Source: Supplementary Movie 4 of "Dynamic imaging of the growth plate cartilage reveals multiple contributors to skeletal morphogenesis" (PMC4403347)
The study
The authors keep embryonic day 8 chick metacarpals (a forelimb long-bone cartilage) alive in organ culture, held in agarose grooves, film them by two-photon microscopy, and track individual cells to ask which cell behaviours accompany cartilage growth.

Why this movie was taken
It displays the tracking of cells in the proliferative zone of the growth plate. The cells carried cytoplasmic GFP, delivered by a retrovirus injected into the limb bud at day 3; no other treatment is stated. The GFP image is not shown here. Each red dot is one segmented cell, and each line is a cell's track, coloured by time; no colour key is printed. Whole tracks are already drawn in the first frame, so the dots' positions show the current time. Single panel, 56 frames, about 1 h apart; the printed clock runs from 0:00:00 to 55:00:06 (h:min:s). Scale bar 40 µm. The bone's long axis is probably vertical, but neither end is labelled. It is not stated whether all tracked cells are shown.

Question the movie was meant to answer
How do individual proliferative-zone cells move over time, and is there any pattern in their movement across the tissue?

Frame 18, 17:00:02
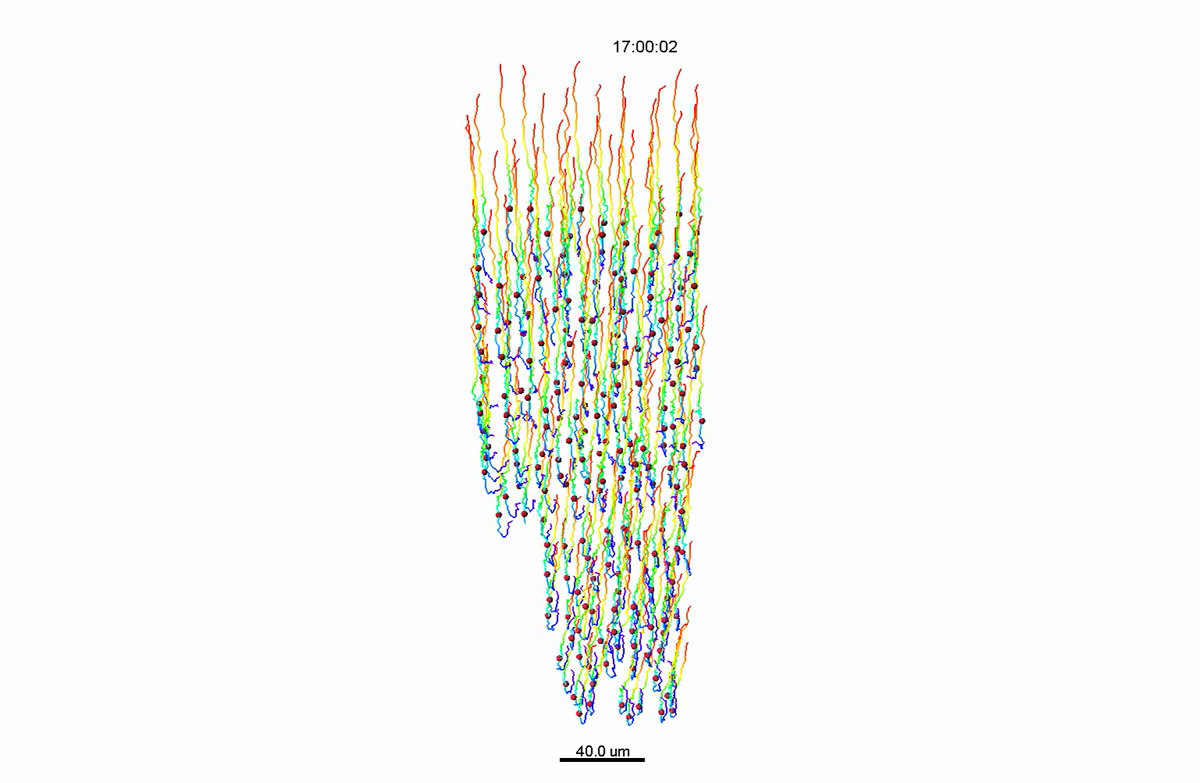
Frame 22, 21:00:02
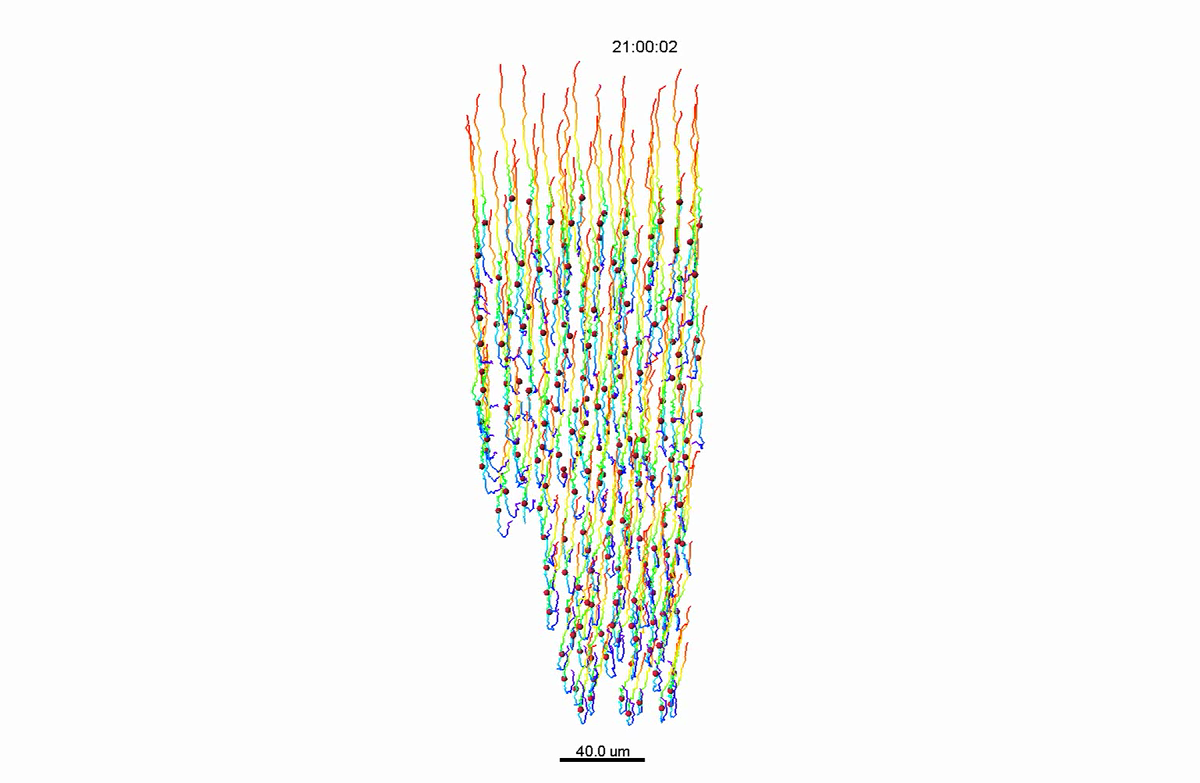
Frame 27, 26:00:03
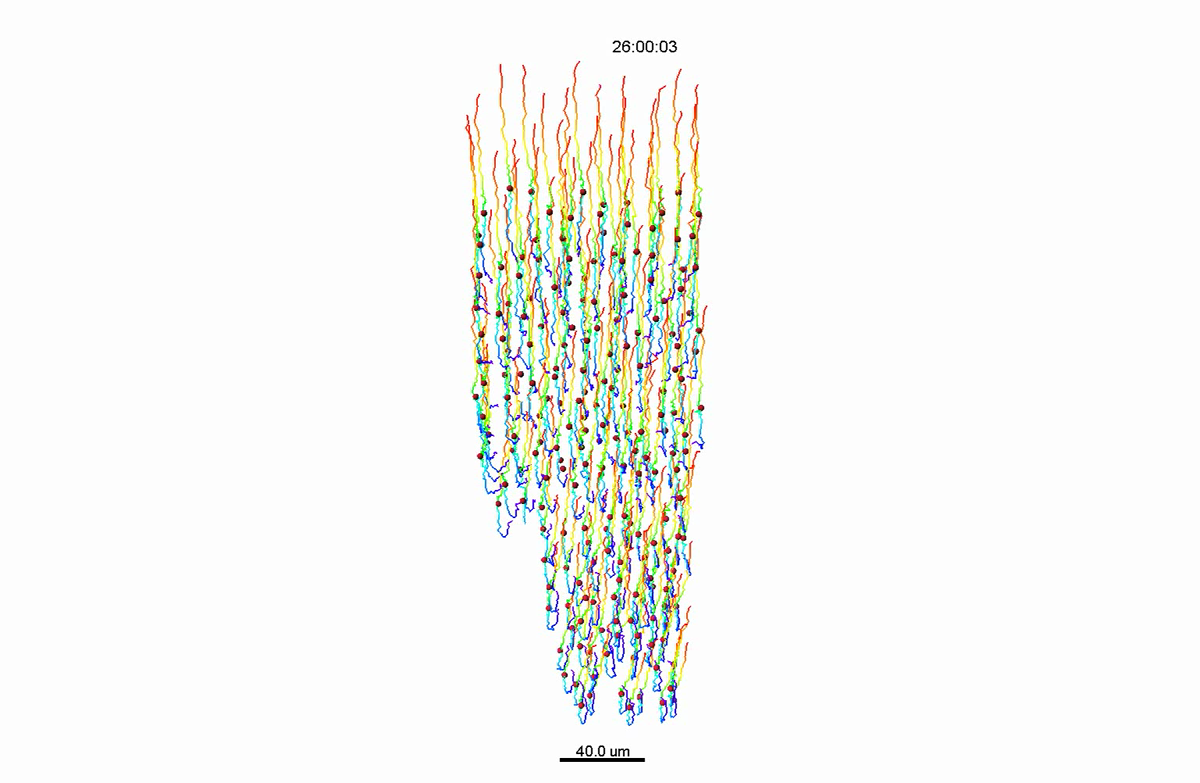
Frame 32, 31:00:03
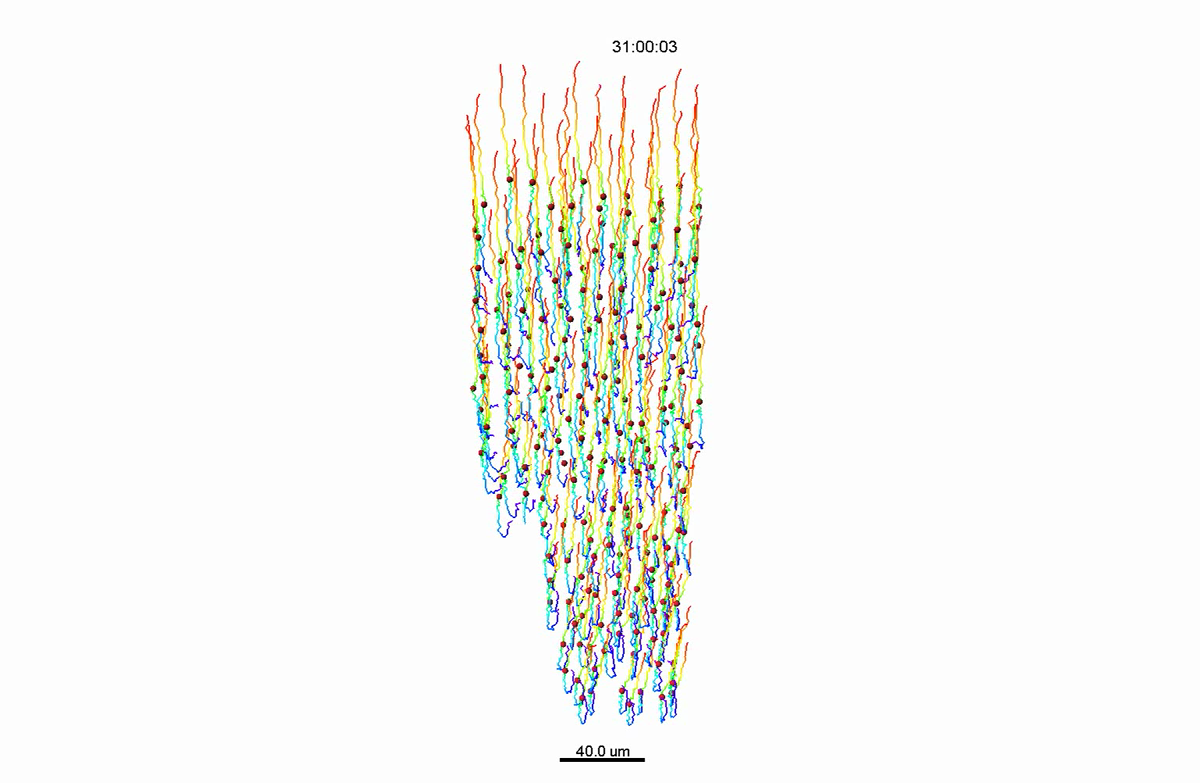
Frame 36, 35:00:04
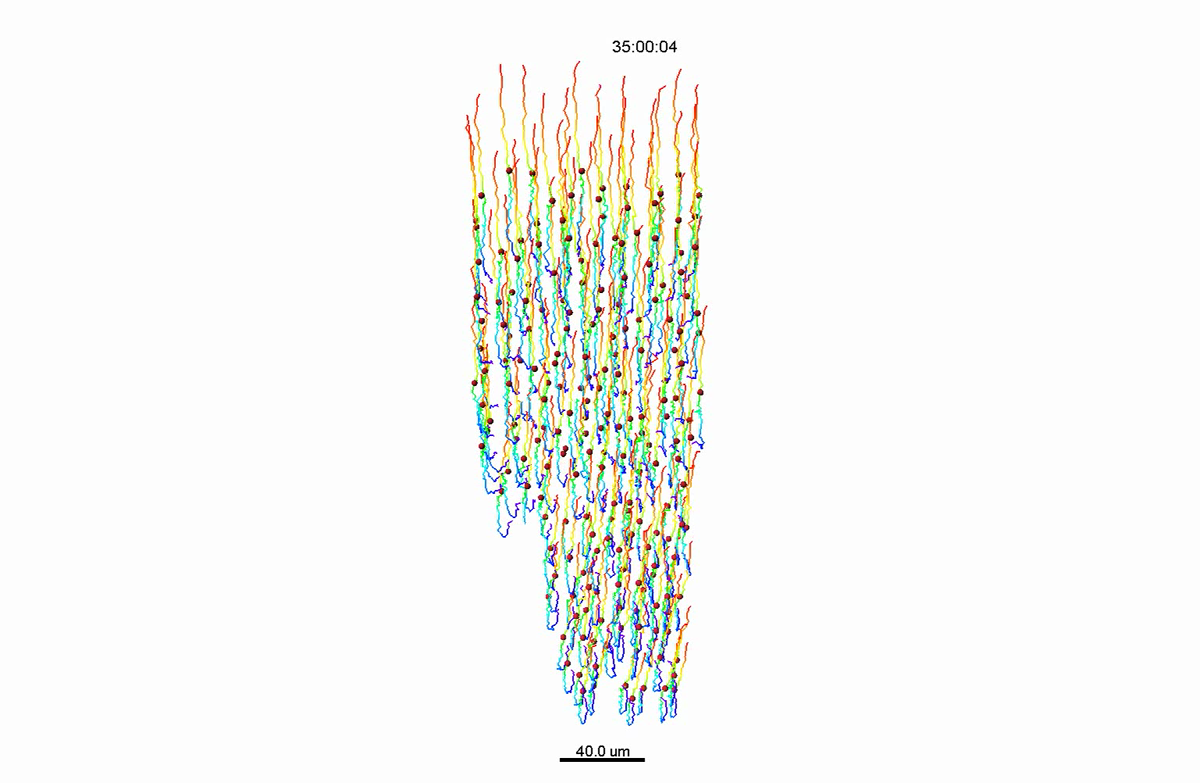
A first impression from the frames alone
Elongation falls into a long lull, then recovers without visible intervention. The frames show end-to-end stretch falling from about 1.3% per hour at the start to just under 0.5% by 17 h and about 0.2% between roughly 21 and 35 h. It then recovers to about 0.5-0.7% by 42-46 h and 0.8-0.9% in the last five hours. A declining explant should not recover, and steady growth should not lull. The movie gives no stated cause. Inferred options are recovery of matrix synthesis or cell enlargement after adaptation to culture, mechanical loading by the agarose that is later released, or synchronised growth after explant stress.

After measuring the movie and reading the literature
Cultured cartilage stalls for hours, then recovers
One chick embryo limb cartilage kept alive under the microscope stretched at about 1.2% per hour at first, slowed to about 0.2% per hour for some 15 hours, then sped up again to 0.9% per hour; one quail sample also dipped and recovered on an earlier schedule, and the authors' own graphs show the chick slowdown although their text does not discuss it.

First, the limits. The cause cannot be tested from the released material: there is one chick and one quail explant, no filmed unmounted control, and no record of temperature, pH or feeding.

What is seen. Embryonic bone lengthens as cartilage cells and matrix expand mainly along the long axis. In this one chick explant the expansion nearly stops and then restarts. A uniform stretch fitted to tracked cells and, separately, to the GFP image of the same recording gives one curve: 1.24% per hour in the first five hours, 0.16-0.22% from 20 to 35 h, 0.87% at the end. Synthetic stretches are recovered, and a direct 20-to-35 h comparison gives 2.9% in total. The dip is in 3 of 3 regions; recovery reaches 2 of 3 by 35-40 h, the lower third following at 40-45 h. A step at 42-43 h looks like a shift, but recovery begins before it.

Shape changes as well. Early expansion is strong across as well as along; widening stops in the lull, and the first recovery is nearly all lengthwise. That argues against agarose blocking, which should push tissue sideways. The quail explant dips too, from 1.28% per hour to near zero at 4-5 h and back to about 1% by 13-16 h. But its timing is about five times earlier, its early decline coincides with drift, and its recovery does widen. So the lengthwise-only restart holds in 1 of 2 explants.

What is inferred. The paper's plain 24 h cultures grew about 1.2% per hour as I read the bars, like the first hours here, whereas the imaged bone gained 31% in 55 h. I favour a temporary loss of growth from culture, stage or handling conditions, at about 40%. The comparison is weak: whole bone against one block, endpoint against time course. Early swelling followed by true growth is close behind at 30%. Rhythm, agarose and cooling are less likely, and none is excluded outright.

What is already in print. The source paper plots this curve: Fig 4f has the plateau and re-acceleration, Fig 4e shows cell and matrix volume flattening, Supp Fig 3c shows velocity falling and rising. The text I read discusses a change at 10 h, not the later stall and restart. PMC6037772, the nearest other paper opened, filmed mouse bone for 18 h and reports linear growth. What remains new is a set of explicit rates and a named stall.

Verdict: solid observation, already plotted, cause unknown. It is a caution that mean growth rates from this 55 h movie average over a stall. Replicates with logged conditions would settle it.

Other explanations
(a) Two superposed processes, 30%: early expansion in both directions (swelling or release after dissection) that decays, then later growth. For, chick: transverse/axial ratio 0.7 at 0-5 h, 0.06 at 35-40 h; transverse decays with tau 5.9 h, axial 11.6 h. Against: early axial rate resembles published culture growth; transverse strain returns in the last 5 h; in quail the early transverse value is uncertain (0.45 [-0.01 to 0.87]). (b) Intrinsic pulsatile or circadian growth, 10%: one cycle only, troughs at about 5 h and about 28 h after the start. (c) Axial blocking by agarose, 8%: blocked tissue should widen, but chick transverse strain is near 0 in the lull and voxel volumes flatten (Fig 4e); depth strain was not measured by me. (d) Stage cooling, 8%: dots of dividing cells rise from about 12 to 15 between 20 and 31 h, which speaks against near-arrest, but the counts are few and noisy. (e) Registration, refocus, tilt or timing artefact, 4%: two readouts agree and synthetic controls pass, but both readouts come from the same recording and would share a scaling or clock error.

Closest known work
PMC4403347 (the source; opened, text through most of Methods): nearest; the same curve is plotted for the same chick explant. What is left as new: only the explicit strain rates, the change in axial/transverse ratio, and naming the lull and recovery. PMC6037772 (opened, passages): fetal mouse ulna, two-photon, 18 h, linear growth over the period; different species, bone and duration. PMC5634781 (opened, passages): same chick metacarpal groove culture, up to 24 h; passages concern division and rearrangement, not strain. PMC5226350 (opened, passages): mouse metatarsal culture, bone growth about 50% slower than in vivo, daily lengths; no hourly course. PMC3817244 (not opened, abstract opening): clock reporter rhythm in mouse growth plate ex vivo, not growth. Six searches found no other report of such a dip and recovery; older organ-culture papers outside the open corpus were not searchable.

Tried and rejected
Dot-matching error: rejected, GFP block matching agrees. Sub-pixel blindness in the lull: rejected by synthetic stretch and the 15 h direct comparison. Restart spreading up from the maturing proximal end: not supported, since the lower third recovers last, not first (35-40 h 0.11 against 0.26 and 0.39). My earlier wording that all thirds recover together was too strong and is withdrawn. Hand-off from matrix to cell growth from the green curve in Fig 4f: not accepted, because total cell and matrix voxels both flatten, though the green curve itself does rise from about 10 to 30 h. First quail detection lost most nuclei mid-movie (25-30 matches) and gave inflated rates with no floor below 0.19 %/h; replaced by detection in Movie 8 with 102-114 matches. Early quail decline coincides with field drift of about 11 px per frame, so it is weaker than the later recovery. Not run: quail block matching, depth strain, Movie 5 division timing.

